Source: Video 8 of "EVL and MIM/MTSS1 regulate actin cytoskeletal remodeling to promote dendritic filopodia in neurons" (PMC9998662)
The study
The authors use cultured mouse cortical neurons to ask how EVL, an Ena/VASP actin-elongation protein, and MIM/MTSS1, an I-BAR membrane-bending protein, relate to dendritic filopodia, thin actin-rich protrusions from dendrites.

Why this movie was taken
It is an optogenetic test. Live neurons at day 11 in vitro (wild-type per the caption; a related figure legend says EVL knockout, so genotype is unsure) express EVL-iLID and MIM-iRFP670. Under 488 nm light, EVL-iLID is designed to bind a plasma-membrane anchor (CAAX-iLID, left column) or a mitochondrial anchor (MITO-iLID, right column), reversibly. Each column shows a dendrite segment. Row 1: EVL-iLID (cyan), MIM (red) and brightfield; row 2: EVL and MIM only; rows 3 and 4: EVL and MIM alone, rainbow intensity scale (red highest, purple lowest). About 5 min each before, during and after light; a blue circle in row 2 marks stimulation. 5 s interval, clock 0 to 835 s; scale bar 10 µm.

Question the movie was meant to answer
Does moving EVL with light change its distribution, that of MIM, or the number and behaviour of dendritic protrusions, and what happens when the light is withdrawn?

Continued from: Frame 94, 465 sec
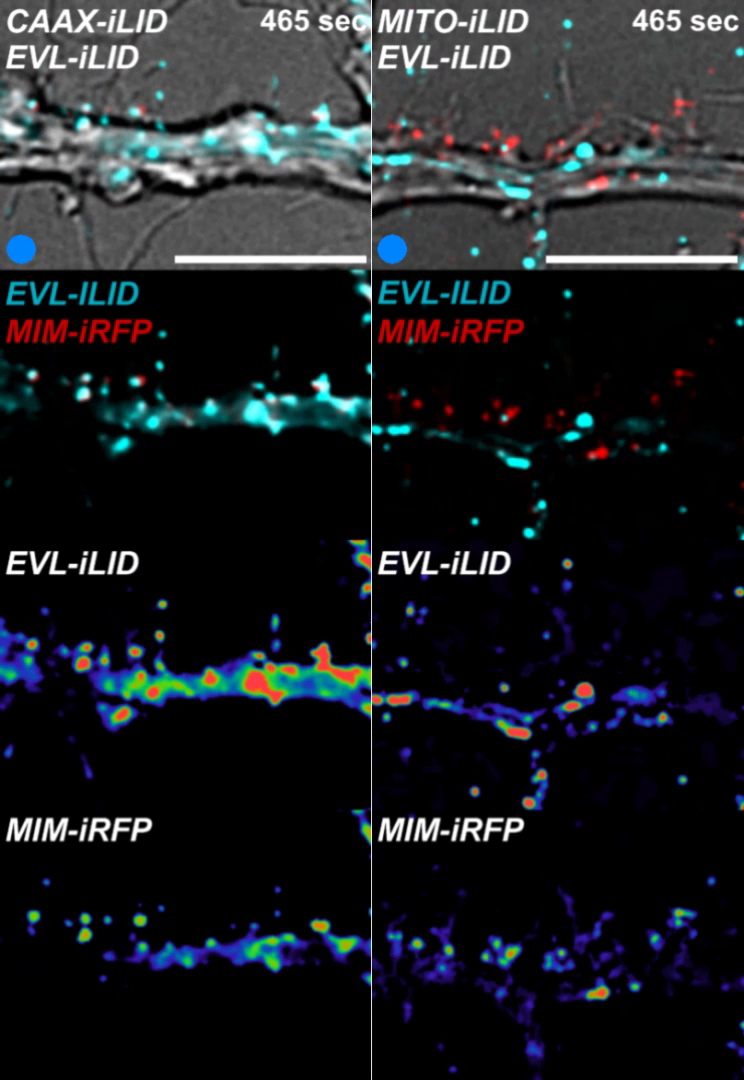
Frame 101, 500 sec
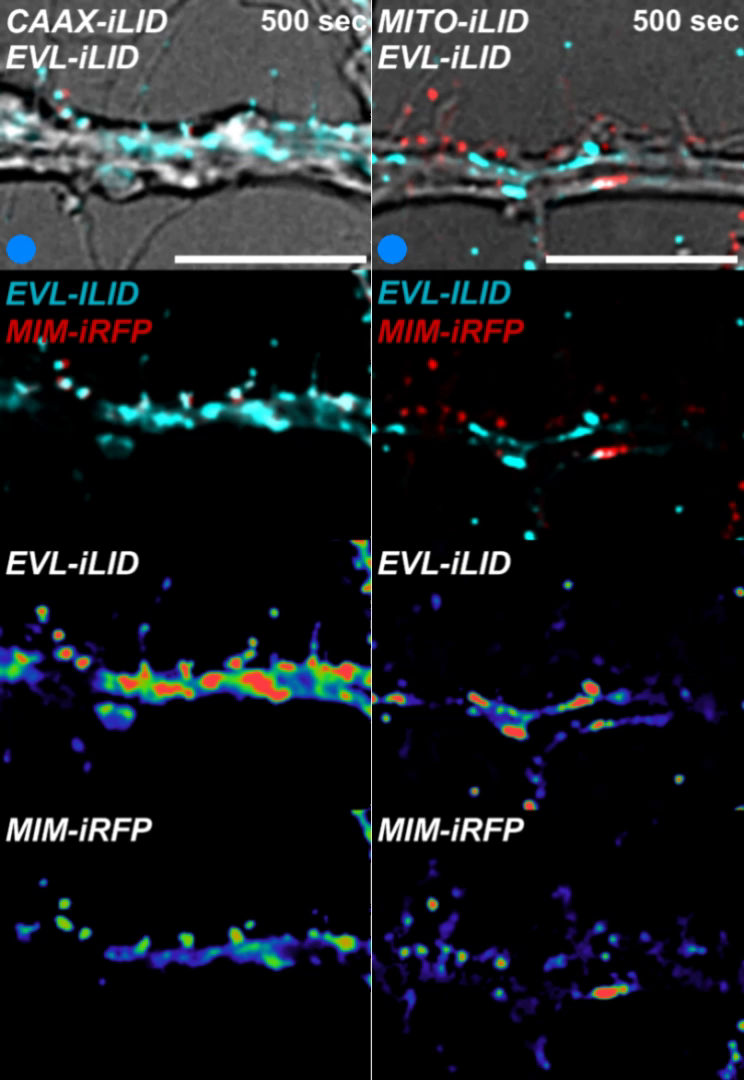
In the dendrite with the membrane anchor, EVL and MIM concentrate together at the margin before EVL reappears along thin processes. At the foot of the earlier 5 µm process, a paired cluster brightens at 475–480 s; by 490 s a beaded EVL line rises there, then mostly fades by 500 s, leaving a spot about 4 µm out. Brightfield shows a thin process standing there throughout, so EVL is more likely reloading a filopodium than building a new one. The broad extension breaks down to a paired spot, and near the same place a thin EVL process about 2 µm long shows by 495–500 s; here MIM could have helped start a protrusion that EVL then elongates. EVL also outlines a rounded bulge on the opposite side more strongly than before the light, with little MIM, as membrane binding would predict.

In the other dendrite, the round body and its neighbour merge back into an elongated one, consistent with mobile mitochondria. The MIM bar intensifies and now overlaps a faint EVL track, so their separation is incomplete. Protrusions stay short, nearly all EVL is gone from them, and MIM puncta persist mainly close to the margin.

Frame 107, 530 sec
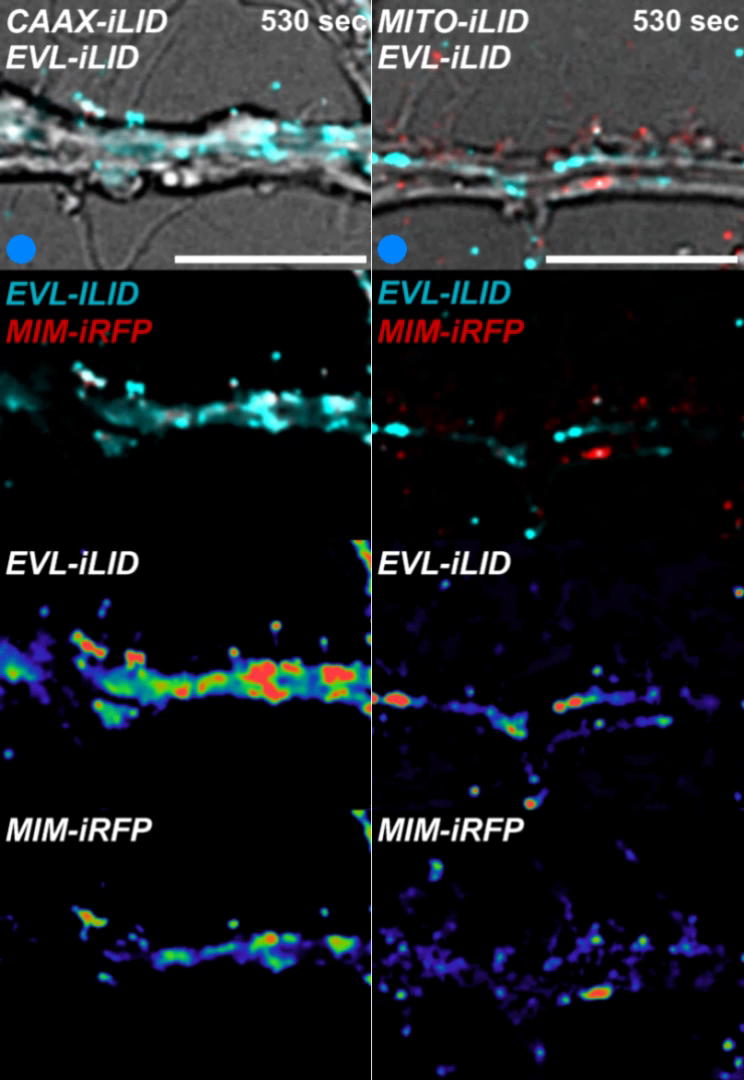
In the dendrite with the membrane anchor, EVL and MIM go through another assembly cycle, with EVL then appearing farther out than MIM. A strong paired cluster builds at the mid-segment margin by 510 s, stands just outside it at 515 s, and dwindles to a small spot by 530 s. At the neighbouring site, where an EVL spot has stood about 1.5–2.5 µm out on and off since before the light, EVL brightens close to the margin at 515 s, and two stacked foci follow at 520–525 s, while MIM strengthens at the base. Only the outer spot remains clear at 530 s. Because that outer position recurs, a standing protrusion being reloaded from a MIM-marked root is likelier than a new one. Farther along, separate paired puncta join into a MIM-rich streak, so MIM is not confined to bases.

In the other dendrite, EVL remains on mitochondrion-like bodies, which separate and redistribute around the junction. The MIM bar dims, then recovers. Along the margin only short protrusions and a few longer faint ones remain; MIM puncta shift among them, one briefly with EVL, so capture is still incomplete. MIM more than 2 µm from the shaft is less than half its baseline level, while MIM close to it is little changed, as expected if MIM withdraws with the shortened protrusions.

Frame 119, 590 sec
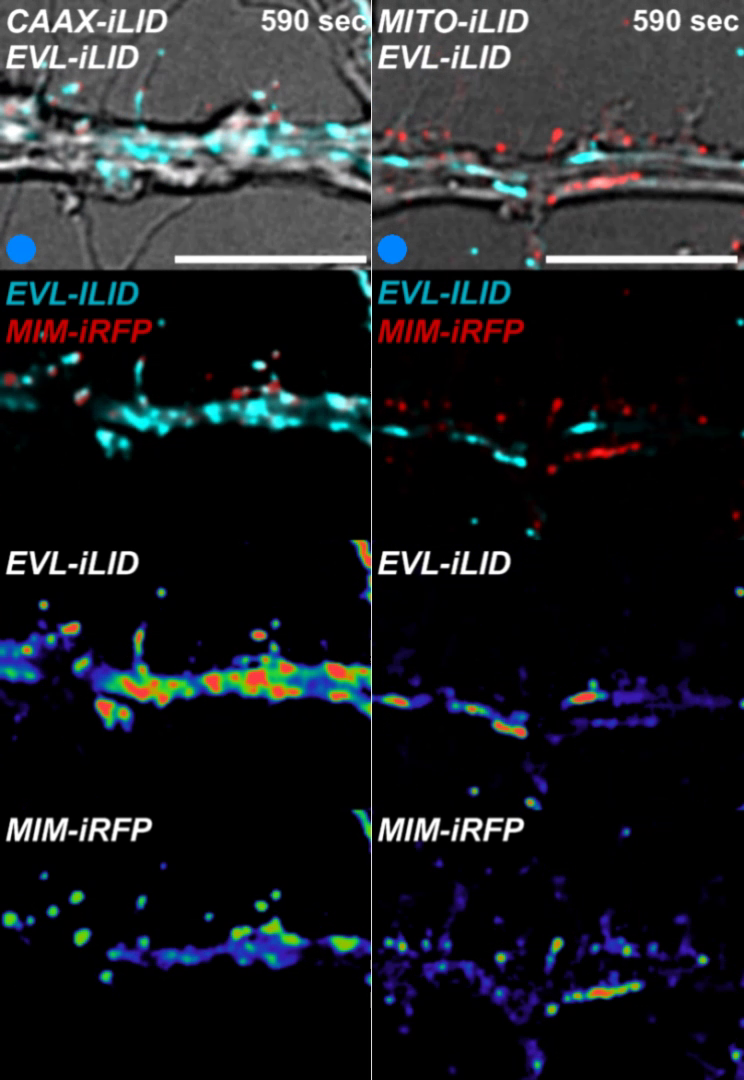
In the dendrite with the membrane anchor, EVL and MIM gather at the margin before EVL extends outward again. At the recurring site, stacked EVL foci appear by 540 s and the inner one gains MIM by 550 s. EVL then breaks into more distant spots, and by 590 s forms a continuous line about 2.5 µm long with a small MIM spot on its outer half. MIM therefore also reaches the distal part of a protrusion, so my suggestion that it acts mainly near the base was too narrow. Mid-segment, a strong paired cluster peaks around 550–560 s, then weakens as spots persist almost 2 µm out. This fits repeated assembly and elongation, though a thin process already standing at the recurring site makes reloading likely there.

In the other dendrite, EVL stays on mitochondrion-like rods that merge and reshape. The MIM bar lengthens from about 1.5 to 4 µm beside only faint EVL, probably along a membrane compartment. EVL is now almost absent from the protrusions, at roughly a fifth of its baseline level there. Only two or three reach 3 µm, against about seven around light-on, while short ones with MIM puncta line the margin. EVL capture has therefore left MIM foci and short protrusions in place while long ones are few, as expected if EVL sustains filopodial length.

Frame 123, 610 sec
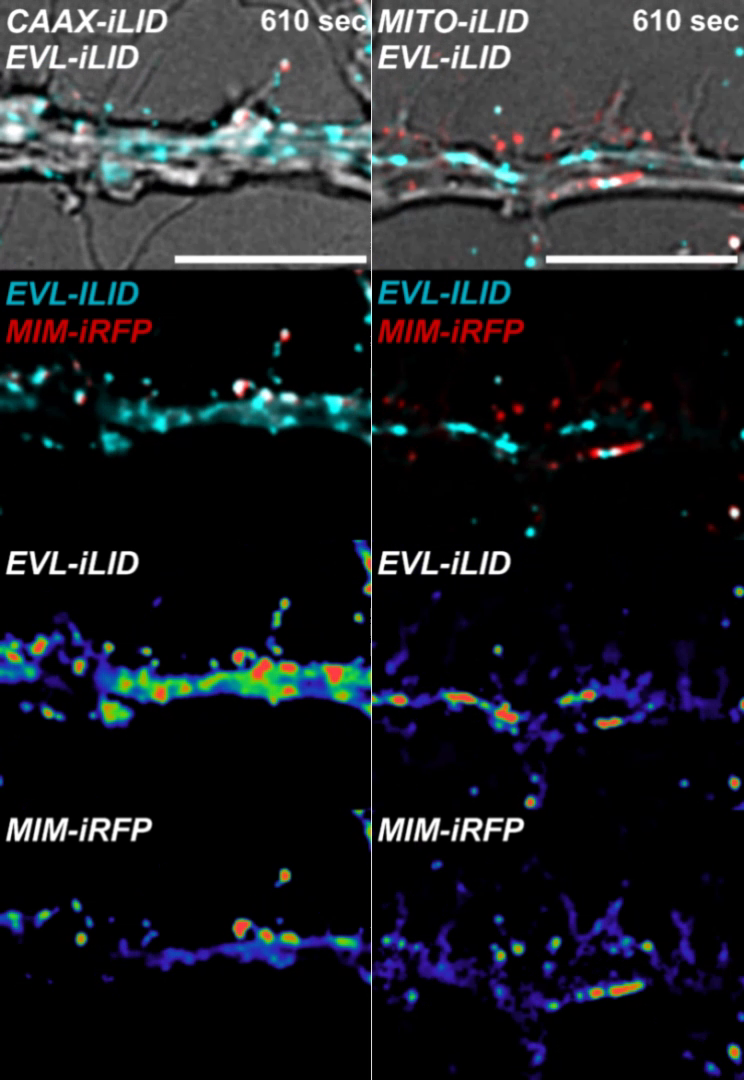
The light is marked off between 600 and 605 s, but neither dendrite has yet released most of its recruited EVL, as expected because iLID binding takes tens of seconds or longer to reverse. In the dendrite with the membrane anchor, the mid-segment site shows the clearest outgrowth so far. A spot containing MIM and EVL advances steadily from about 1.5 to 3 µm beyond the margin between 595 and 610 s, with EVL beads behind it and a thin process now visible in brightfield. This fits a filopodium extending with both proteins near its tip, driven by actin polymerisation begun in the light, while another paired cluster strengthens at the margin nearby. The recurring site instead loses its EVL line, which breaks into shrinking spots.

In the other dendrite, EVL joins the MIM bar by 595 s, before light-off, so this is not release; it resembles the baseline visits, or a mitochondrion moving alongside. Mitochondrion-like bodies stay bright. Faint EVL reappears around the protrusions by 610 s, perhaps early release, but MIM and brightfield sharpen too, so focus may contribute.

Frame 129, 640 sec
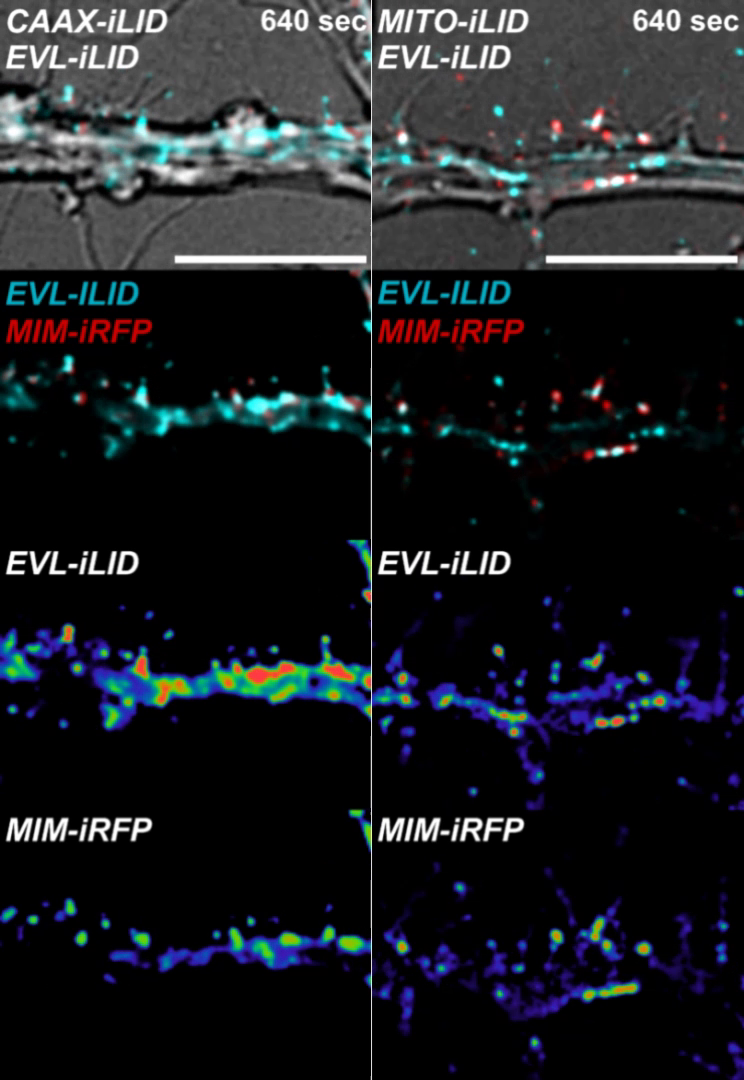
In the dendrite with the mitochondrial anchor, EVL is now probably leaving mitochondria and becoming available to protrusions again. From 615 s the dense EVL rods along the shaft break into smaller, dimmer beads, losing most of their dense signal by 635 s, and the body in the departing process fades by 630–640 s. EVL puncta build up beyond the shaft over the same period, and by 640 s several overlap MIM in the protrusion fan. This opposite change makes a focus shift alone less likely and strengthens the hint of early release. It fits dark reversion of iLID, with freed EVL rebinding MIM-rich sites near the margin; MIM among the protrusions also brightens from 610 s. EVL also remains at the MIM bar, so that association does not depend on capture.

In the membrane-anchor dendrite, the advancing spot reaches about 3.5 µm by 615–620 s at the end of a thin process visible in brightfield, so it was riding a filopodial tip. The spot is gone at 625 s, while the bare process lasts about 5 s longer and then collapses or leaves focus. The strong paired cluster at its base also weakens. Shaft EVL has lost only about a tenth of its light-induced rise, and short EVL spikes of about 1 µm stand at the margin by 640 s, so protrusive activity has not stopped.

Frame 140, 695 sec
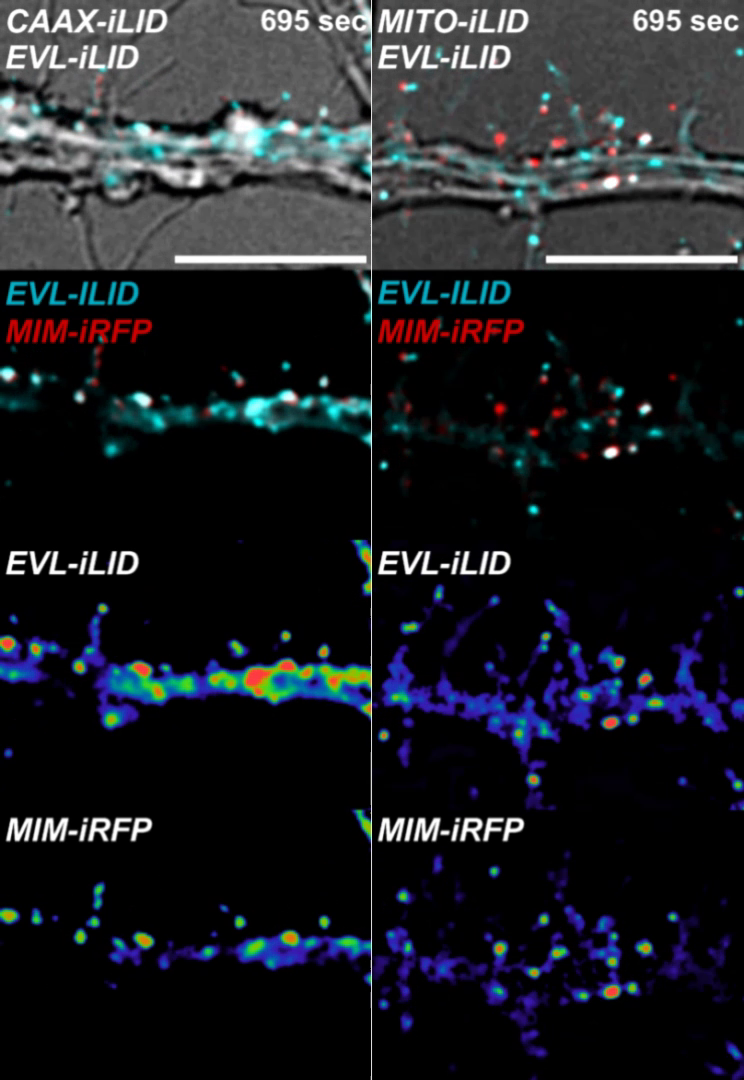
In the dendrite with the mitochondrial anchor, EVL has largely left the mitochondrion-like bodies and spread back through the shaft and protrusions, as expected from dark reversal of iLID. The remaining rods split into puncta by about 650 s; by 670–685 s weaker, more continuous EVL fills the shaft and traces several thin processes. EVL among the protrusions already exceeds its level before the light, while long protrusions are still few, so refilling comes before any clear regrowth. Some EVL puncta again overlap MIM in the protrusions. The MIM bar contracts into a compact spot that keeps EVL, so this pairing is separate from mitochondrial capture.

In the membrane-anchor dendrite, shaft EVL has lost about a quarter of its light-induced rise while shaft MIM is steady, which fits slow release from the membrane better than bleaching or focus. Many margin foci still contain both proteins. At the recurring site a spot of EVL rides the end of a thin process from about 2.2 to 3.1 µm between 645 and 660 s, with MIM at or just behind it; both then leave, yet the bare process still stands. A process about 2 µm long, carrying EVL and MIM puncta, appears nearby by 695 s. Protrusive activity thus outlasts the light, as it preceded it.

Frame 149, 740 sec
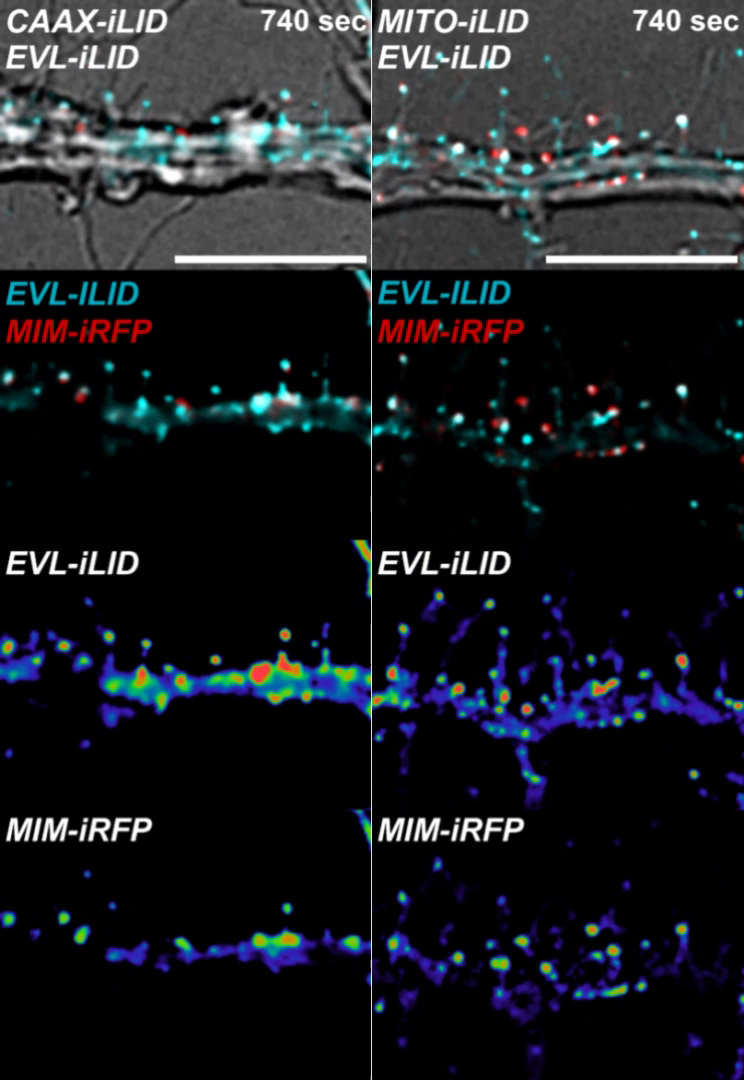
In the dendrite with the mitochondrial anchor, released EVL is now redistributing into protrusions. By 720 s it traces several thin processes standing on the shaft, and bright EVL puncta multiply at their bases and along their lengths. By 740 s several of these contain MIM, with a strong paired spot beside one process. MIM traces the processes only faintly at 720 s, so EVL's return is not simply sharper focus, although filopodia that were already present may just be refilling. The MIM bar spreads from its compact spot into a chain as EVL there weakens, so the pairing I said it kept was another temporary visit.

In the membrane-anchor dendrite, the 2 µm process breaks into puncta and largely fades. A paired cluster strengthens at the margin around 720–730 s, and by 740 s a spot with EVL and some MIM stands about 1.5 µm beyond it. Nearby, a thin EVL spike carries little MIM. The cycles therefore continue without light, while EVL in the shaft has fallen by about a third of its light-induced rise. That is far slower than the loss of the mitochondrial rods, perhaps because shaft EVL includes cytoplasmic protein as well as what the membrane held.

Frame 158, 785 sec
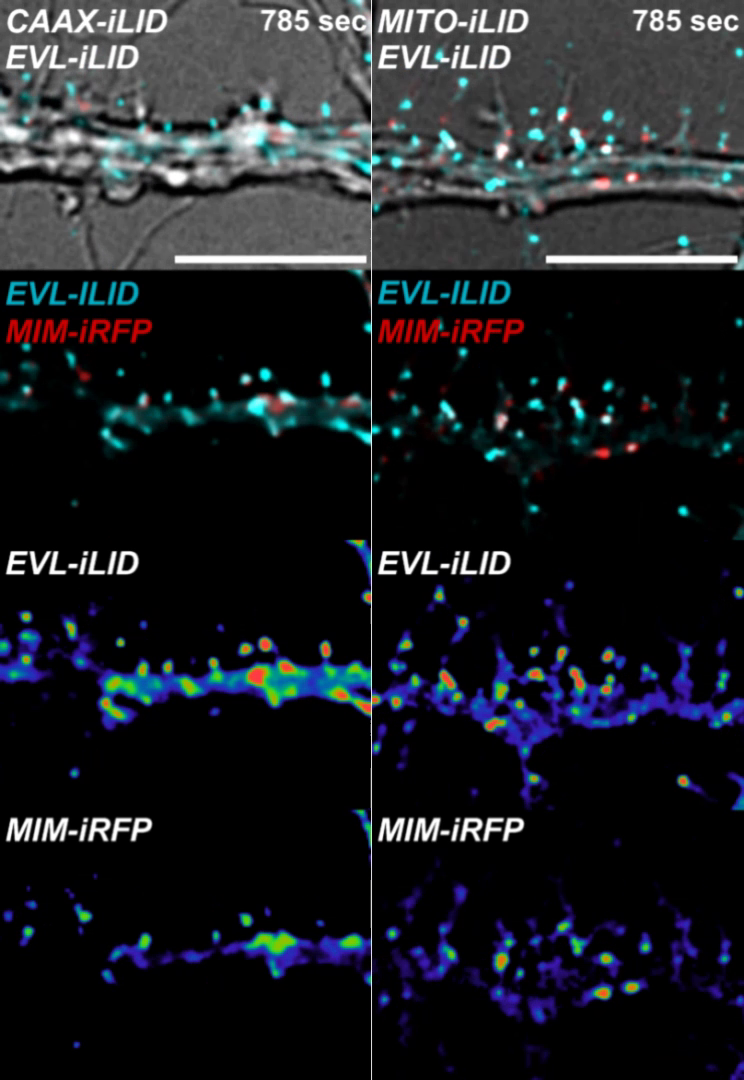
In the dendrite with the mitochondrial anchor, EVL continues to concentrate in protrusions rather than returning to mitochondrion-like rods, peaking near 780 s at two to three times its level before the light. Bright EVL puncta multiply among the processes, and from about 770 s several lengthen into streaks roughly 1 µm long near protrusion bases. Freed EVL is probably joining growing filament ends or bundles, although no single filopodium can be followed lengthening. MIM loses some compact puncta and traces the processes more continuously; some processes stand taller again in brightfield, which would fit regrowth, though focus may contribute. Many EVL puncta now carry little MIM, and the MIM bar condenses into two spots with little EVL, so recovery in protrusions does not require matched amounts of both proteins.

In the membrane-anchor dendrite, EVL and MIM build two strong neighbouring clusters at the margin around 755–760 s. MIM weakens by 770 s, and by 785 s EVL foci stand about 1 µm outside, only one clearly with MIM. This repeats the assembly-then-outward pattern without light. Shaft EVL keeps falling steadily and has now lost about half of its light-induced rise, so the membrane recruitment also appears to reverse.

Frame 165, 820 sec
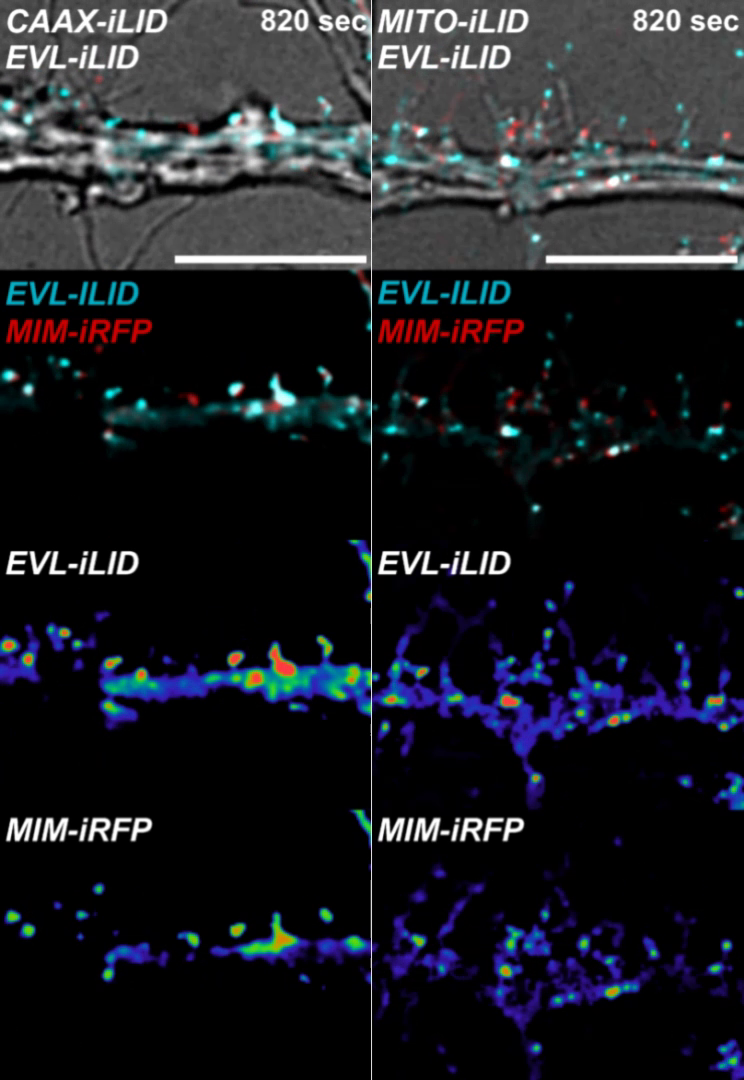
In the dendrite with the membrane anchor, EVL and MIM still assemble together at the margin more than three minutes after light-off. A paired spot just outside the shaft strengthens by 800 s; by 810–820 s the pair forms a pointed extension about 1.5 µm tall, joined to the shaft cluster. This spot precedes the visible link, so the assembly-then-outward order I described is not fixed; inward movement or filling of an existing protrusion is possible. A neighbouring hooked EVL process carries MIM near its end.

In the other dendrite, EVL's bright protrusion foci dim after 800 s, leaving weaker EVL along many processes and stronger spots near the shaft. The accumulation was therefore transient, though no dense rods return. MIM builds a column about 2 µm long among the protrusions by 815 s, with EVL mainly at its base, then disperses within 5 s, perhaps by membrane turnover or moving out of focus. EVL also revisits the MIM bar.

